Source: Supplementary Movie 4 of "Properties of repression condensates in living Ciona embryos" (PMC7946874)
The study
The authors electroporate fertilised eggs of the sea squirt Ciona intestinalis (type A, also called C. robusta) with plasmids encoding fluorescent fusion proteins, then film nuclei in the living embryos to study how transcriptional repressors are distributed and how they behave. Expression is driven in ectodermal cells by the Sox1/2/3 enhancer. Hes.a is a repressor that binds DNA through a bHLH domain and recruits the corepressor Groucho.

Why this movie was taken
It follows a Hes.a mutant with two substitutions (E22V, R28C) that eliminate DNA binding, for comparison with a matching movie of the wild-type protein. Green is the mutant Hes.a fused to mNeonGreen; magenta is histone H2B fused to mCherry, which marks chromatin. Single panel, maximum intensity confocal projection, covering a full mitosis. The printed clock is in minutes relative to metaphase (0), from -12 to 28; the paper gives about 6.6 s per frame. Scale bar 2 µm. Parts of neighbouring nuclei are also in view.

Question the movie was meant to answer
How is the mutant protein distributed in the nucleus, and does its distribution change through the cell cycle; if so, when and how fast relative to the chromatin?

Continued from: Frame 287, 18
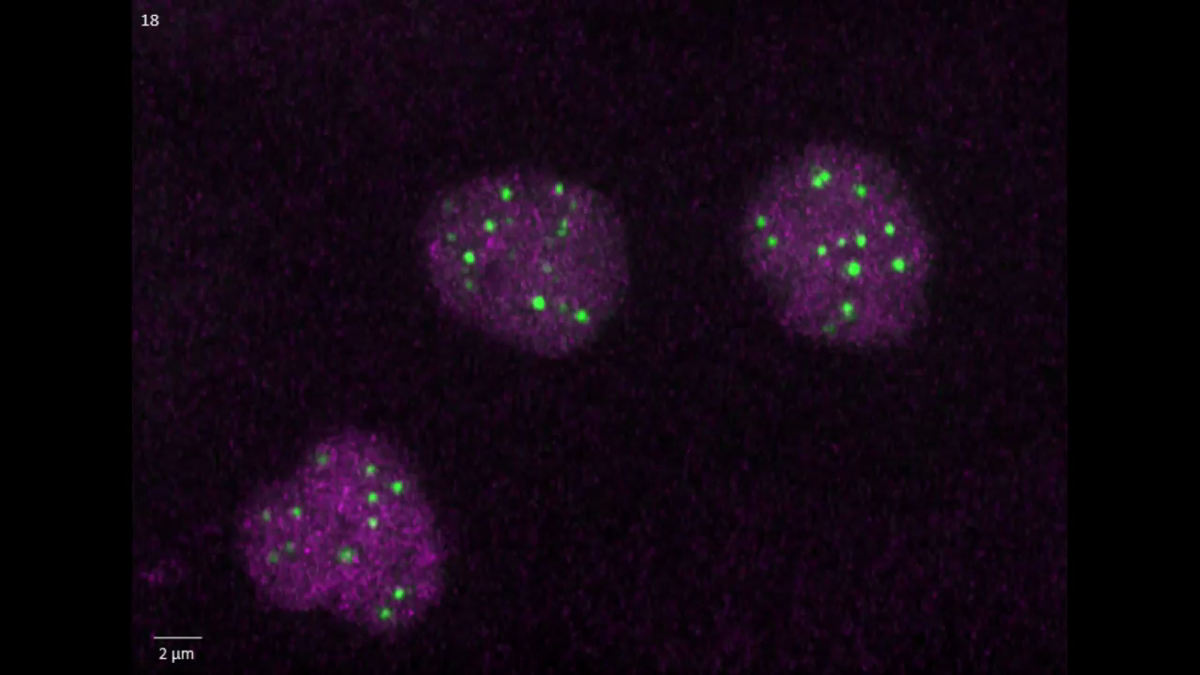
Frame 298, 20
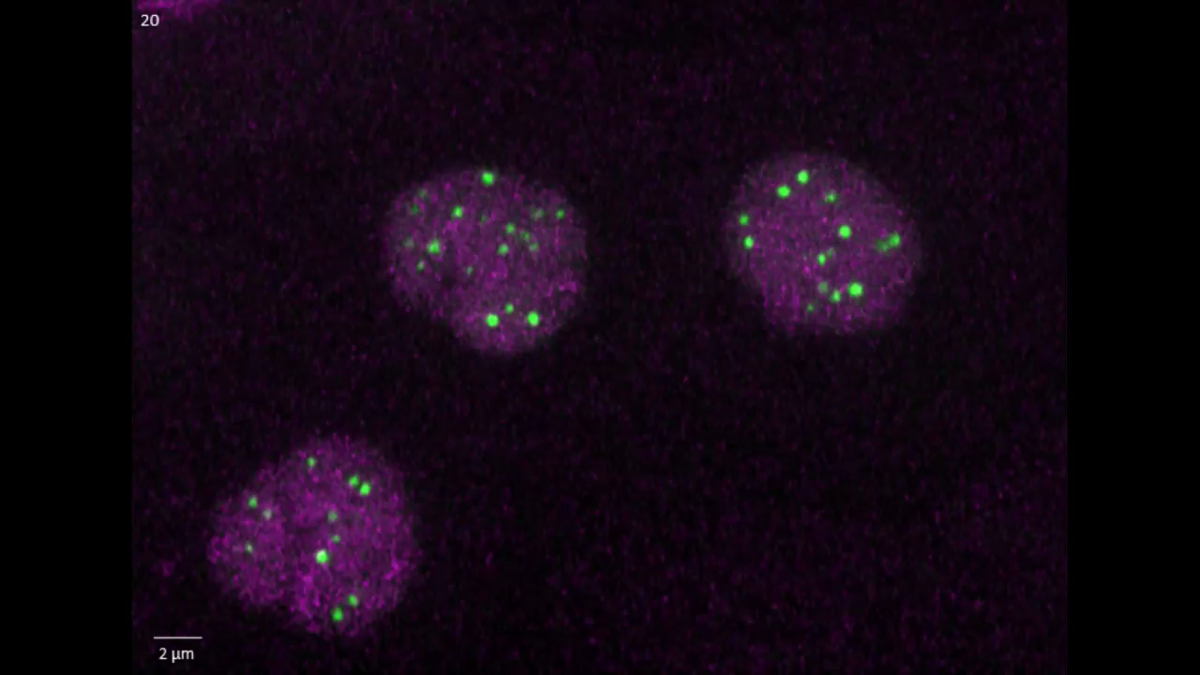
The three nuclei remain in interphase, with H2B uncondensed and mutant Hes.a still held in puncta. The clearest change is in the outer daughter's long-lived close pair, whose members part to about 1 µm and remain distinct. These two had only been near each other, and any tether between them must be loose, though nuclear rotation could also widen the projected gap. In the inner daughter, a small punctum between two bright ones overlaps its neighbour and then reappears. In the third nucleus, another pair closes from about 1.3 to 0.6 µm without merging. Encounters in these few minutes thus end without fusion, unlike the two lasting mergers soon after mitosis.

The inner daughter shows a few more faint puncta, about 17 in all, but with the bright ones little changed this could be a shift in depth as easily as new assembly.

The third nucleus keeps its notch while the inner daughter develops an indentation and bulge. The daughter's contour is probably changed by turning or external deformation. In the third nucleus, which recently left mitosis, a lasting fold or incompletely merged chromosome groups remain possible. All three nuclei shift the same way, by unequal amounts, supporting tissue movement.

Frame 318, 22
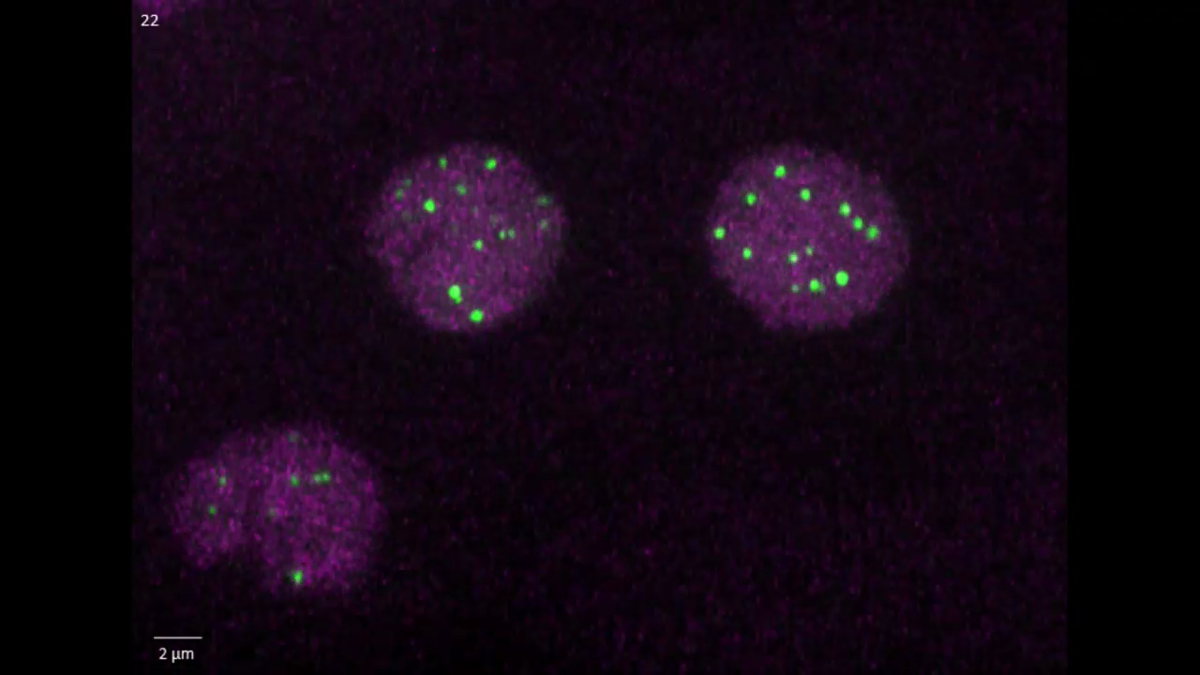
The two daughters stay in interphase, with H2B uncondensed and mutant Hes.a in about 14 to 17 puncta each, so the plateau holds. The inner daughter loses its bulge and rounds up. Its small punctum touches one of the bright pair again, but so briefly and repeatedly that overlap is likelier than fusion.

The third nucleus changes most: its Hes.a puncta fall from about 11 to 8 and most dim, and the brightest central one disappears within roughly a minute. This could be the start of prophase disassembly, but H2B shows no condensation and also looks dimmer at 22, so the nucleus probably is leaving the imaged depth. Its upper pair touches and reopens; its lower pair ends as one elongated spot, either overlap or a possible merger.

The third nucleus's cleft deepens along a faint seam already present at 20. A feature that persists as the nucleus moves is better explained by incompletely merged chromosome groups or a stable envelope fold than by passing deformation.

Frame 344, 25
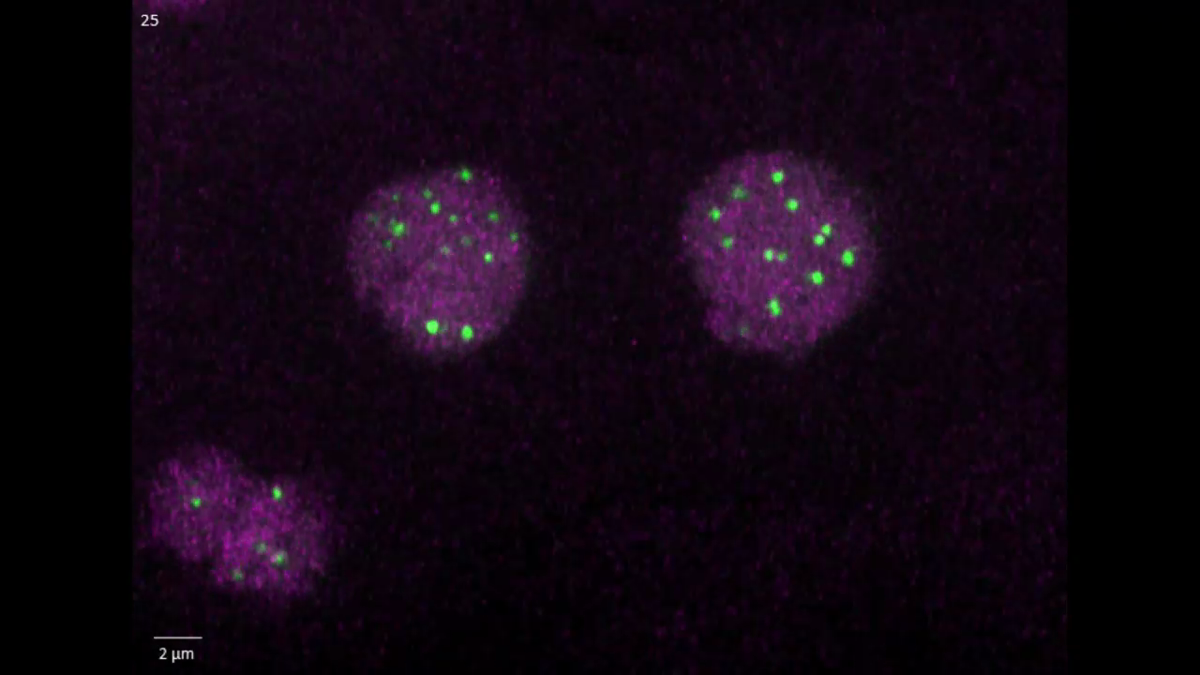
The two daughters stay in interphase, with H2B uncondensed and mutant Hes.a in about 12 to 15 puncta each, so assemblies rebuilt within minutes of division have now persisted with little net change for over ten. The inner daughter's bright pair stays distinct, about 1.3 to 1.5 µm apart, while its small companion repeatedly touches and leaves. The outer daughter's lower pair ends as one elongated spot, which could be overlap or contact and is not proof of fusion.

The third nucleus falls from eight to about five visible puncta, but some re-brighten and H2B stays uncondensed. Prophase loss elsewhere in this movie ran to completion within a few minutes, so this nucleus is more likely leaving the imaged depth. Its upper pair opens again, so that contact was not fusion. Its seam persists as it turns, becoming a waist between two lobes, which supports a lasting fold or incompletely merged compartments. All three nuclei shift together by over a micron, consistent with tissue movement.

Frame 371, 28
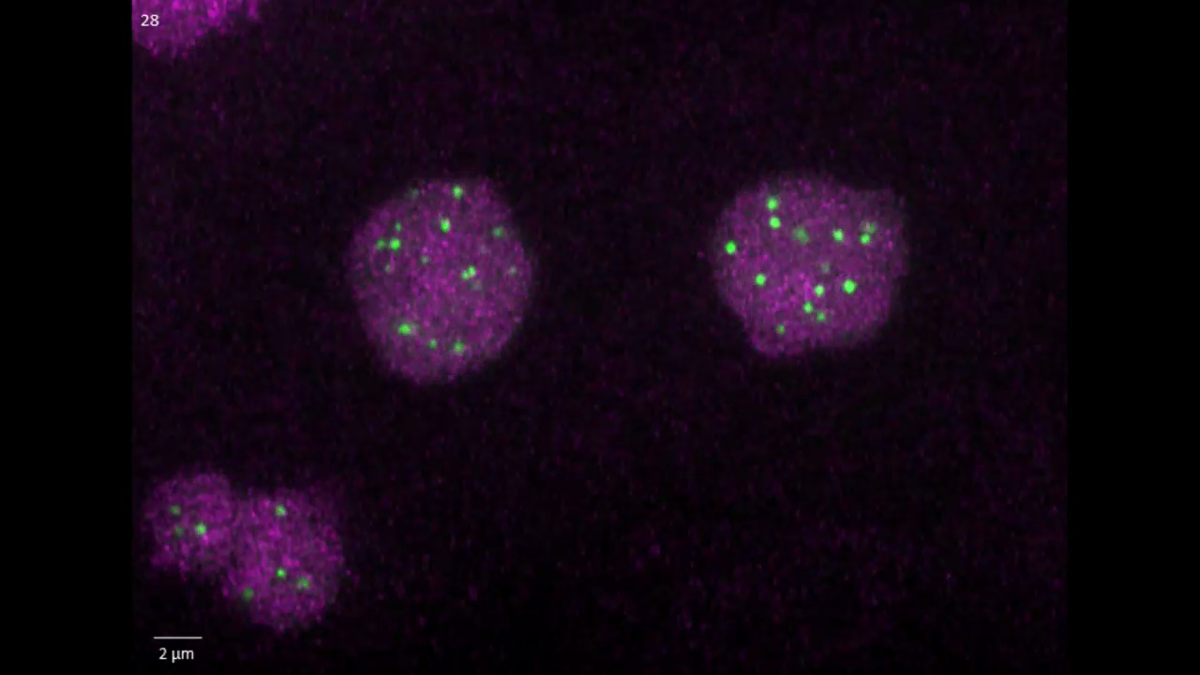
The daughter nuclei are still in interphase as the movie ends, with uncondensed H2B and mutant Hes.a in about 13 to 17 puncta each, so assemblies lost before metaphase have been rebuilt and maintained without DNA binding. The outer daughter's elongated lower spot resolves into two puncta again, and the inner daughter's small companion stays distinct as its bright neighbours spread to about 2.2 µm apart. Assembly is therefore reversible over the cell cycle. The lasting mergers came while young nuclei were refilling with Hes.a; in the later plateau close encounters mostly come apart, so the puncta can fuse but rarely do so once established.

The third nucleus nearly loses its puncta by 27, then shows about seven by 28 as its H2B also recovers, so it was shifting in depth, not entering prophase. Its lobes now look almost separate, suggesting a deep cleft or incompletely merged compartments, though two adjacent nuclei are possible.

A fourth nucleus, partly in view, has bright H2B, diffuse Hes.a well above the cytoplasm and, near 27, two puncta at the very edge of the view. Its cell therefore does express the mutant. It lies where the neighbour last seen in mitosis left the view and could be one of its daughters, already rebuilding assemblies.

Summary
Hes.a normally binds DNA and recruits Groucho. The mutant cannot bind DNA, yet in these ectodermal nuclei it collects into compact puncta within a diffuse nuclear pool, presumably through protein–protein contacts. From −12 to −7 the central interphase nucleus holds about 15 to 20. They disappear mostly between about −5 and −3, before H2B resolves into condensed chromosomes. Then, from about −3 to −2.5, the diffuse nuclear pool empties and the cytoplasm brightens by about 40%, as expected if the nuclear envelope opens. Chromosomes align around 0 and separate by 2 with no Hes.a puncta or enrichment on them, while the cytoplasm stays brighter. As H2B decondenses after 3, small puncta return: barely detectable after 4, distinct by 5 to 6, and about 16 per daughter by 7. They then brighten, and a few fuse, until about 12; numbers roughly hold to 28. A neighbour loses its puncta between 6 and 9 and releases its diffuse pool near 10, so each cell's own cycle sets the timing. Mitotic phosphorylation and its reversal, with envelope opening and nuclear import, probably drive this switch, but no kinase or envelope marker was imaged.

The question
The movie answers clearly for distribution and timing. Mutant Hes.a is punctate plus diffuse in interphase (−12, 15, 20, 28), loses its puncta over about four minutes before metaphase, is cytoplasmic and off the chromosomes through metaphase and anaphase (2), and reassembles from about 4 to 7, brightening until about 11. Loss comes before both obvious chromosome condensation and release to the cytoplasm; return follows the start of decondensation. DNA binding is therefore not needed for puncta to form, dissolve or re-form. Dispersal, not wholesale destruction, is supported by the cytoplasmic rise in two cells. In the matching wild-type movie puncta are finer and more numerous, at least one spot lingers beside the chromosomes until about metaphase, and puncta return nearer 9 to 10. That is one cell against one, with expression levels unknown, so the comparison is suggestive. One division was followed fully.

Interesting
1. Pairs of puncta merge into one lasting punctum at about 11 in one daughter and just before 12 in the other, with roughly the summed brightness. Companion movies of this mutant show two droplets joining and rounding up, and bleached puncta regaining signal within seconds, so they are fluid. Yet many close pairs part again. They may miss each other in depth, or chromatin may keep them apart. I am fairly confident of fusion, less so of why it is rare later. Fast 3D tracking would test this.

2. One daughter is lobed at 6 and rounds up by about 9, while the third nucleus, which left mitosis only a few minutes later, keeps a seam and looks almost double at 28. Chromosome groups may acquire separate envelopes and merge at different rates. This is plausible for the daughter but uncertain for the third nucleus, which could be folded or two nuclei. A lamin or nuclear pore marker in 3D would distinguish these.

3. An H2B clump leaves the chromosomes as the nucleus opens, runs out at about 0.2 µm per second, waits more than 10 µm away through anaphase and then approaches a daughter. A similar clump nears the third nucleus after its mitosis. They could be histone-coated plasmid or chromosome fragments; I cannot say which. In cultured cells transfected plasmid enters nuclei at telophase (PMC8776997). Plasmid-specific FISH, a kinetochore marker, and embryos injected with H2B mRNA without plasmid would test this.

